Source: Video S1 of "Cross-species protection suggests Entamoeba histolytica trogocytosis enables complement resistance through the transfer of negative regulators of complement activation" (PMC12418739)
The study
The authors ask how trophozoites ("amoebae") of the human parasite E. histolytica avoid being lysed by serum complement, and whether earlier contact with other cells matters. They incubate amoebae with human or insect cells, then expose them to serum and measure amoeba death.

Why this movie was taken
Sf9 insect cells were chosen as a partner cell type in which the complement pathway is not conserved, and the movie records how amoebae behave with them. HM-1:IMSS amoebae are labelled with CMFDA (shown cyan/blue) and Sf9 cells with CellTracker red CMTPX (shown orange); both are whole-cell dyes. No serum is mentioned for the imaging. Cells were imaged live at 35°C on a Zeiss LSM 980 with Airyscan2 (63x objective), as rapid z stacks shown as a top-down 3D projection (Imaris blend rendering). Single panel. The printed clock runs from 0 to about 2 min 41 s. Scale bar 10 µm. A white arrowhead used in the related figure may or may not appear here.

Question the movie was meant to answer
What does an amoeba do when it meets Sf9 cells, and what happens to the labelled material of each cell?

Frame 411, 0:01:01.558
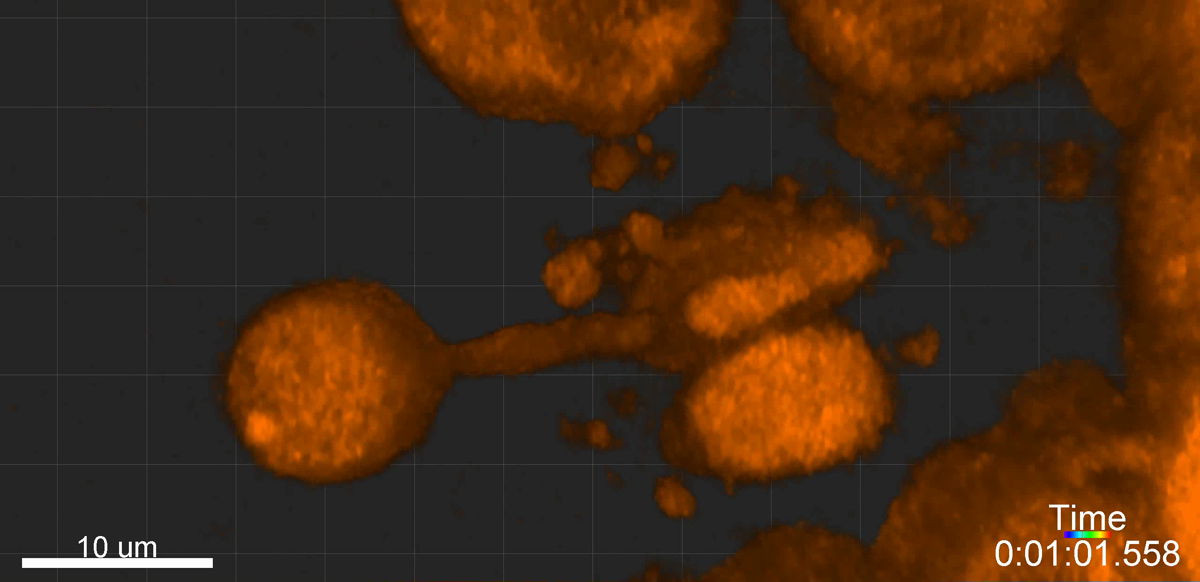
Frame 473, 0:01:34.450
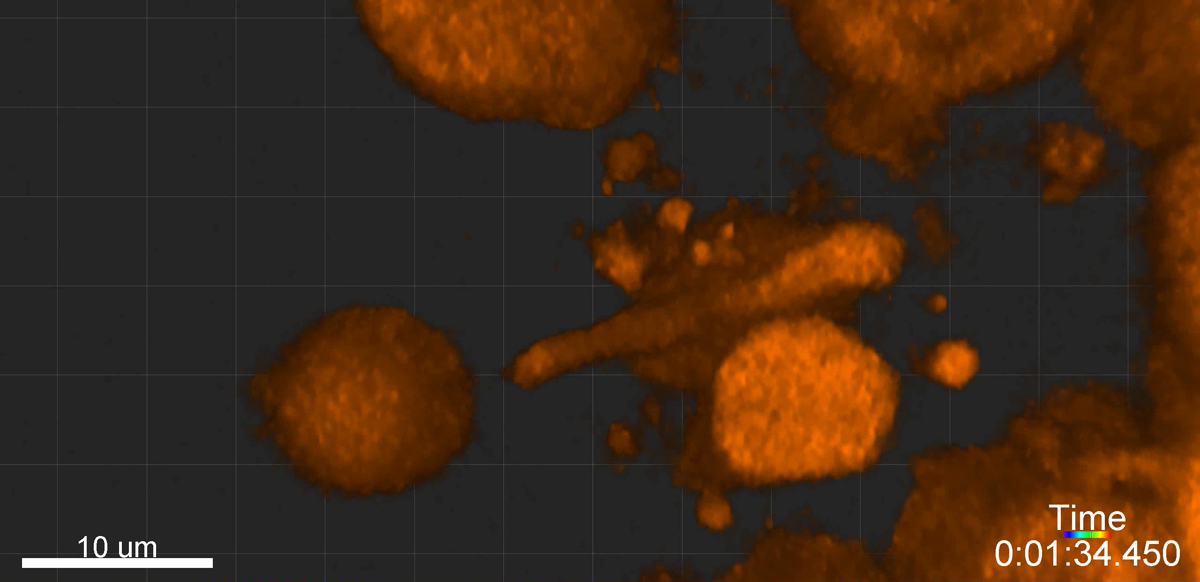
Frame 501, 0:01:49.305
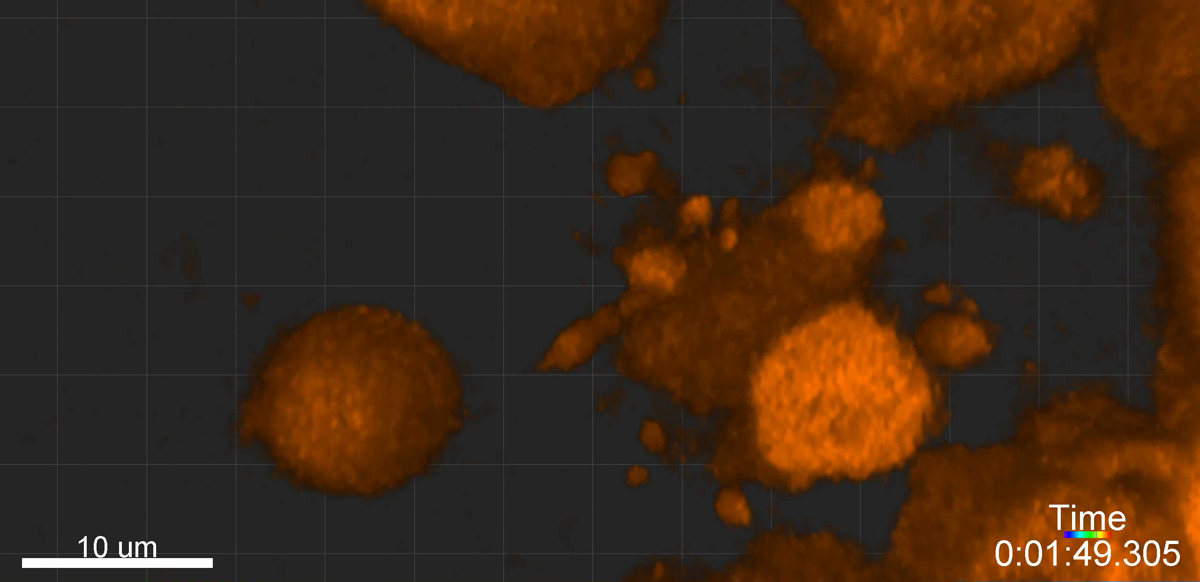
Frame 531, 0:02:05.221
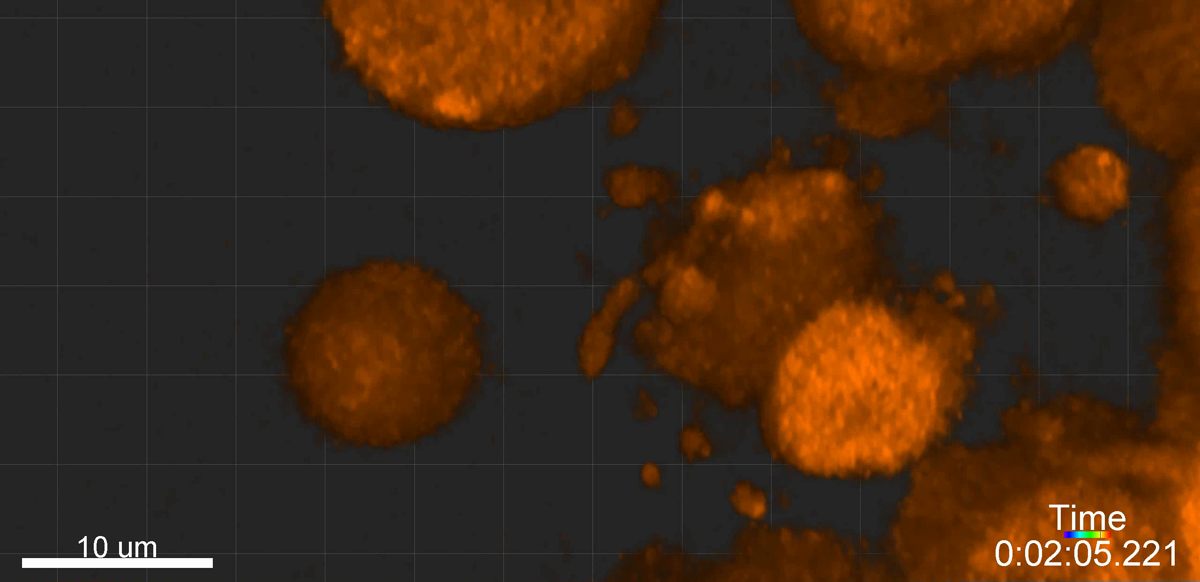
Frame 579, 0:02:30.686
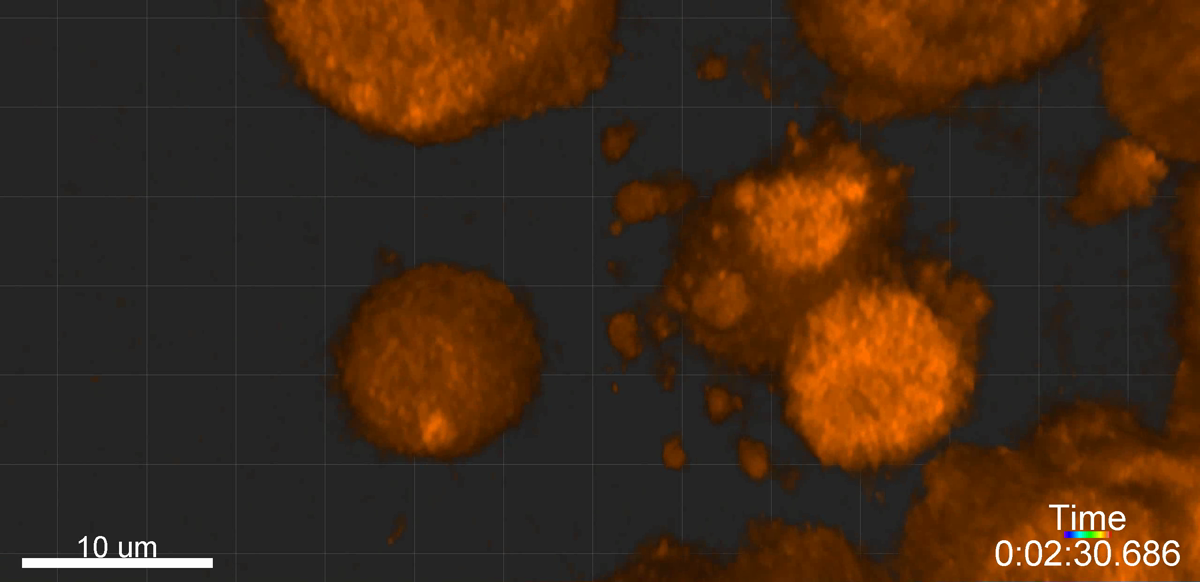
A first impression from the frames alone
Severed strand stays straight after the cut, then its inner half rounds up within about 10 s. Frames: after parting at about 1:21 the strand stays straight and about 23 µm long until roughly 1:35-1:37. By about 1:46 its inner half is a rounded body 4-5 µm across. Inference: pull from the prey cannot be all that keeps it straight, since that pull ended about 15 s earlier; an actin coat, cytoskeletal track or viscous cytoplasm could hold it and then let go. Rough estimate: a rod about 11 µm long and 2.5 µm wide has nearly the volume of a 4.5-5 µm sphere, so simple rounding is plausible and would leave spare membrane to fold or shed. Tilting in depth is still the main rival.

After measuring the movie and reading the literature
Eaten strand's bright half seems to round up
In one recorded amoeba, the bright inner half of a bitten-off thread of insect cell shortens to a round spot within about 20 seconds of being severed, fastest in the second half of that time, but the movie's flat view cannot tell true rounding from the thread tilting or sinking.

In one amoeba, a thread of an Sf9 cell has been drawn deep into the body. It thins at the prey from 77 s and is a faint wisp by 81-83 s. The first reader saw the severed strand stay straight and full length for 15 s, then its inner half round up, and inferred that something holds it and lets go.

What cannot be tested comes first: there are no raw z stacks and no actin or membrane marker, so neither true length nor cause can be measured.

The shape change is in the pixels. The bright inner part goes from 10.7 x 2.6 um at 83 s to 4.2 x 3.2 um at 103 s. The course is slow then fast: the brightest core hardly shortens until about 91 s, then halves by 103 s. At a lower threshold it shortens slowly from the start, and end-to-end length falls from 23.2 um at 83 s to 21.2 um at 92-95 s. So the full-length 15 s hold is not confirmed; a shorter, threshold-dependent pause is. The outer half stays slender past 130 s.

I expected the strand simply to follow the amoeba, which was becoming rounder. That failed: along the strand the amoeba shortened by 6% while the bright part shortened by about 60%, and earlier the rod had lengthened while the amoeba rounded.

Two facts still weaken a holding mechanism. The amoeba remained attached to the prey until about 113-116 s, so only the thread's own pull had ended. And brightness in this Blend rendering appears to depend on where an object meets the near face of the imaged volume: the prey went from 18% to 76% to 23% bright, with a sharp-edged disc beside a dim wall. The bright half is then probably the shallow half, and tilting would shorten it. That the strand tilted is inferred, not shown; neighbours kept steady brightness, so there was no common focus shift. The body's bright area later grows to 25 um2, so it does not report volume. Widening of the end argues for some real rounding. Rod and strand may also be two objects.

The only other recorded bite (Videos S2 and S3) rounds within about 4 s of detachment, with no pause: 0 of 1.

Figure 5a pictures this very bite, strand at 01:19 and round at 01:43, without kinetics; Fig. S4 plots only death. The tunnel-to-trogosome transition is published (PMC5524646). What is left is one timed, projected shortening: an ordinary bite, already pictured, until raw stacks show otherwise.

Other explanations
1. Tilt, sinking or a changed section at the near face explains nearly all, about 30%. For: the middle fades into the deeper dim body rather than visibly retracting; the bright area later more than doubles, so it is not a conserved quantity. Against: widening of the end. Also against a common focus shift: the right-hand and lower-right neighbours keep steady brightness, so the prey's change is its own and says nothing direct about the strand.
2. A coat or tunnel membrane holds the strand, then lets go, about 12%. For: the slow-then-fast course; the outer remnant stays slender; tunnel kinases leave new trogosomes (PMC5524646). Against: the pause depends on threshold, end-to-end length falls from the start, the amoeba was still pulling on the prey, the other bite shows no pause, and no actin or membrane marker.
3. Passive shortening with the amoeba: rejected as sufficient (6% against 60%). It could account for part of the end-to-end fall (about 16%). The large inclusion's rounding (1.32 to 1.06, 83-102 s) is not good support either, as its aspect ratio also fell to 1.10 and rose to 1.41 before the cut.
4. Rod and strand are two objects that line up, about 30%, compatible with all the above. For: a dark gap separates them until about 65 s (dip in a check at 56-62 s on a straight sampling line that may miss a bent path). Against: they look continuous from about 75 s; the authors describe one long narrow portion.
5. Fusion could explain growth after 130 s: untested.
6. Repeated frames or bleaching: rejected.

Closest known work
Nearest opened: PMC5524646 (passages): live imaging of E. histolytica eating CHO and Caco-2 cells through long thin tunnels that give trogosomes; AGCK1 sits on the tunnel and leaves the new trogosome rapidly. Same: tunnel to trogosome. Differs: no timing of shape relaxation in the passages read. Left as new: only a timed, projected shortening in one cell.
PMC8616307 (passages opened): review; trogocytic tunnel as the key step, tubular bridge between mature and new trogosomes; no relaxation kinetics in the passages read.
PMC3531509 (passages opened): EhCaBP3 and actin on cups and new phagosomes, CaBP3 through scission; red cells, not strands.
PMC4066688 (passages opened): red-cell eating; nothing found on elongated phagosomes relaxing.
PMC12716991 (not opened, abstract only): target cell cortical tension biases macrophage trogocytosis; different cell and question.

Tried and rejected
Passive following of the amoeba's shape: rejected as sufficient after the direct comparison; it was my leading account before. My earlier statement that no slow-then-fast course exists is withdrawn: it rested on one threshold. Volume conservation from projected axes: not usable, because brightness depends on depth. Automatic tip tracking failed before 79 s, in scattered frames where the inner-tip mask ran to the image edge (e.g. 487, 490, 497) and after about 122 s; those rows were not used. Seven literature searches showed no report of delayed rounding of a severed strand; they cover titles and abstracts only.

